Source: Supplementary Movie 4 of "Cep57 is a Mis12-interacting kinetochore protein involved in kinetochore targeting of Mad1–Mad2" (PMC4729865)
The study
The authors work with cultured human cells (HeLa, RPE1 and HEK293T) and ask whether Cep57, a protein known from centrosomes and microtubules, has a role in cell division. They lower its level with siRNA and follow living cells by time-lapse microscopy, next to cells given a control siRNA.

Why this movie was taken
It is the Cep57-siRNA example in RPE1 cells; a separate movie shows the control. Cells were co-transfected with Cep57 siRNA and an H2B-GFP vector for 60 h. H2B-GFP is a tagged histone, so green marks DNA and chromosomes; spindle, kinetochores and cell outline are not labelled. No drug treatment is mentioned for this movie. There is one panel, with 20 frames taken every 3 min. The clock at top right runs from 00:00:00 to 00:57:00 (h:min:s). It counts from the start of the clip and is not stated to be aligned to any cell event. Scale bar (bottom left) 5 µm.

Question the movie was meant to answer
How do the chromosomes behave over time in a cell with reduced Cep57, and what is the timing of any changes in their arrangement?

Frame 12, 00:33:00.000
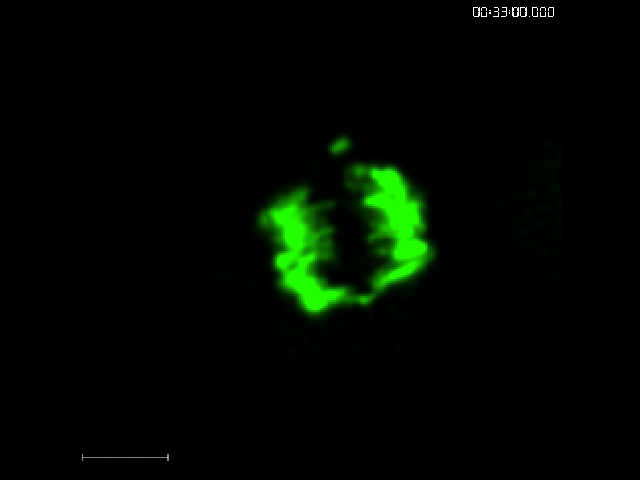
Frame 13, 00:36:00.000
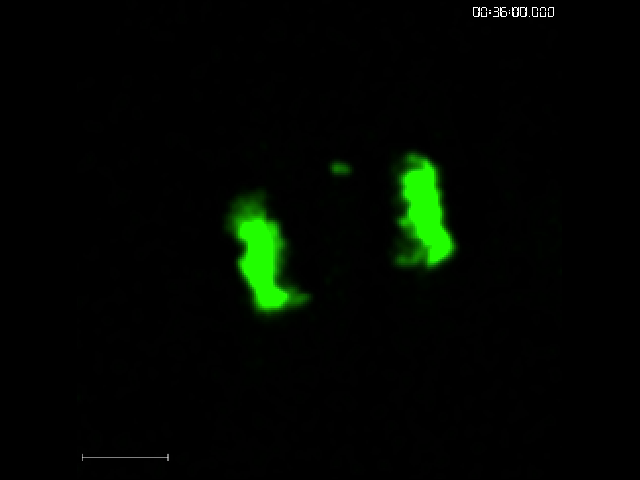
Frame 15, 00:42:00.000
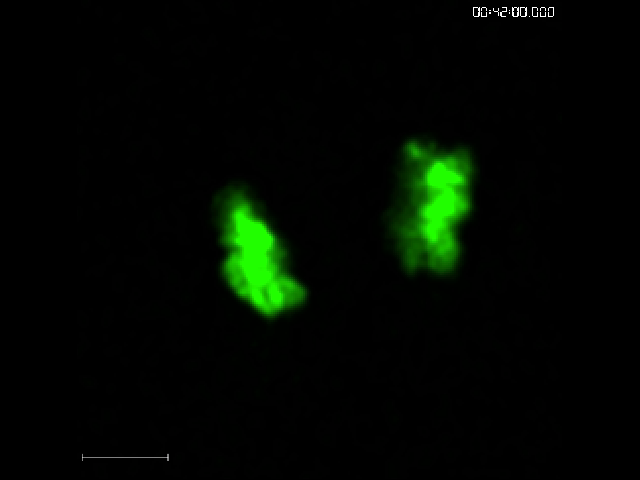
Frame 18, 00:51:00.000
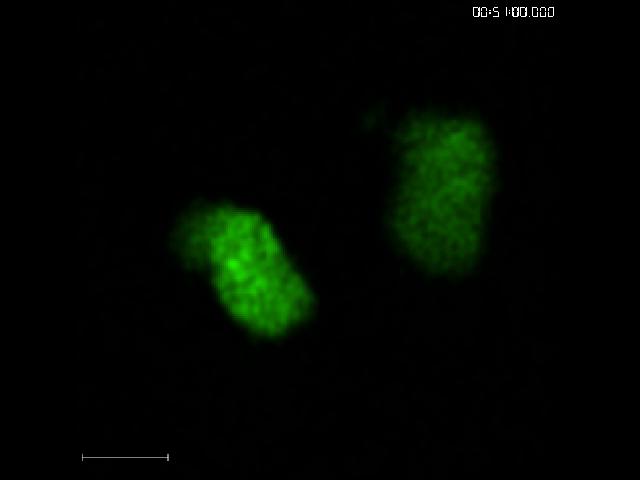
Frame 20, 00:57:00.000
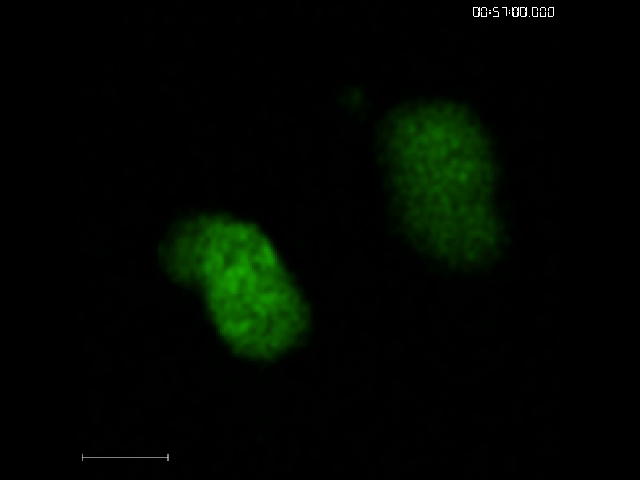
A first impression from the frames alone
Chromatin body seems to touch a daughter set, then separates and drifts away as the nucleus re-forms. Seen: the fragment is at the equator at 36 min. From 39 min the nearer set carries a projection on that side, with a brighter tip at 42-45 min that fades at 48. A detached faint patch appears there at 51 min and persists at 54 and 57. By eye, the patch moves about 1.5 µm farther from the inter-nuclear axis between 51 and 57 min while staying on the same daughter's side. Inference: the projection tip and the patch may be one late chromosome that reached the set but was not enclosed when the envelope sealed, so it was lost after contact rather than simply left at the midzone. The outward drift could come from cytoplasm flow as the daughter re-spreads. Alternative: the projection is an ordinary arm that retracts, while the fragment was out of focus throughout. The contact step is not established.

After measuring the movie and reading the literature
Stray chromosome may touch daughter set, then separate
In one dividing human cell with reduced Cep57, a chromosome left in the middle vanishes just as a bump appears on the nearer daughter set, and a faint DNA body later lies beside that daughter nucleus, but one picture every three minutes cannot show whether the stray chromosome touched the set and came off again.

Contact between the stray chromosome and the daughter set cannot be tested here: that needs fast z-stacks with envelope and centromere markers. The sequence was seen in one cell, and in none of three other movies opened.

A chromosome late to the metaphase plate in this Cep57-siRNA RPE1 cell is left at the equator when anaphase begins. The first reader saw a bump on the nearer daughter set, then a faint free patch beside that daughter, and suggested contact followed by loss.

The sequence of images is real. At 36 min the body is free, about 0.9 µm to the right of the midpoint between the sets. At 39 min the equator is essentially empty (smoothed maximum 5.9, down from 99) and a spur of similar brightness (121) projects from the right set towards the equator. A tip remains at 42 and 45 min, dims to a lobe at 48, and from 51 min a detached patch persists for three frames far above background. It moves 1.2 µm away from the inter-nuclear axis between 51 and 57 min; its gap to the nucleus grows clearly only until 54 min. Some of this is movement of the nuclei and rotation of the axis.

The step from images to contact is weak. In favour, the timing fits, the lobe leads into the patch, and the bump lasts longer than spurs in the one control RPE1 cell. Against, a bright corner already exists on this set at 36 min while the fragment is free, and it matches the later tip well in position. The opposite corner and the control sets carry spurs as large in early anaphase. The fragment would also have to travel 3.1 µm, first inward, when the sets had almost stopped separating. The right daughter loses about 38% of its signal while the left hardly changes, so focus could hide and reveal a body. The late body is probably the same chromosome (about 85%), but contact followed by separation is only about 30% likely. Any cause, including Cep57, is untested.

In the one Cep57-siRNA HeLa cell, late chromatin draws in to the nuclei instead; the two control cells shed no body.

Figure 4a shows this very cell, with arrows on the misaligned and lagging chromosome up to 36 min of the clip, then skips to 42 and 57 min without arrows. Supplementary Figure 4 counts laggards, and I found no discussion of their fate. That laggards either rejoin a nucleus or become micronuclei is known. This is one suggestive example of a known outcome with an unproven intermediate step.

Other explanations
R1 (25%). Ordinary arm on the set, with the fragment out of focus and back in view by 51 min. For: pre-existing corner peak at 36 min; a larger spur on the set's other corner with no laggard there (0.79 µm² at 36 min, 0.48 at 39); control spurs of 0.53-0.57 µm² 3-6 min after the first anaphase frame (other3 frames 17-18); focus loss on the right. Against: 39 min has no peak at the old corner position, the timing coincides, and the 48 min lobe leads to the patch. R2 (35%). The fragment comes close, or overlaps in projection, without attaching. Not separable from contact in a single view at 3 min. R3 (10%). Bud or bleb from the daughter nucleus, unrelated to the fragment. For: haze joining the patch at 51 min. Against: the fragment would have to vanish. R4. Noise, compression or debris: rejected; three frames at more than 20 background SD. R5. Outward drift by cytoplasmic flow: untested; nuclei move and the axis rotates in the same frames.

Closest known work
Nearest opened: PMC10082326 (passages read), review. Same: most laggards correct and rejoin the main nuclei; a minority, and misaligned chromosomes especially, become separate micronuclei; late-aligning chromosomes lag more. Differs: no passage I read describes contact with a set followed by separation. PMC6505630 (passages read), PtK1: laggards form micronuclei in one daughter, including from a chromosome that never aligned; contact then loss not in the passages read. PMC8629432 (passages read), human-cell kinetochore tracking: most lazy kinetochores are corrected in anaphase and uncorrected ones raise micronuclei; its movies last 3-17 min, so late fate is not followed. PMC6051344 (passages read), RPE1: scores 'apparently correct divisions with the appearance of a micronucleus'; the path is not described in the passages read. PMC7502055 (passages read): later fates of micronuclei, not their birth. Not opened: Orr et al. 2021 (PMC8595644, not in the collection) and Gomes et al. 2022, both cited in the review. Left as new: only the unproven contact-then-loss step, in one cell.

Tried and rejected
Noise or debris as the origin of the patch. Brightness matching to prove identity: rejected, because the sets are saturated and the right side loses signal. Proving contact by the spur alone: rejected, because control and opposite-corner spurs are similar in early anaphase and a corner peak pre-exists. Steady separation from 51 to 57 min: rejected, because the gap grows consistently only to 54 min. Looking for a repeat in Movie 6: late chromatin draws in to the nuclei instead. Neighbouring nuclei picked up by the control segmentation were ignored. The nocodazole movies 1-2 were not opened (30 min interval, drug-arrested).

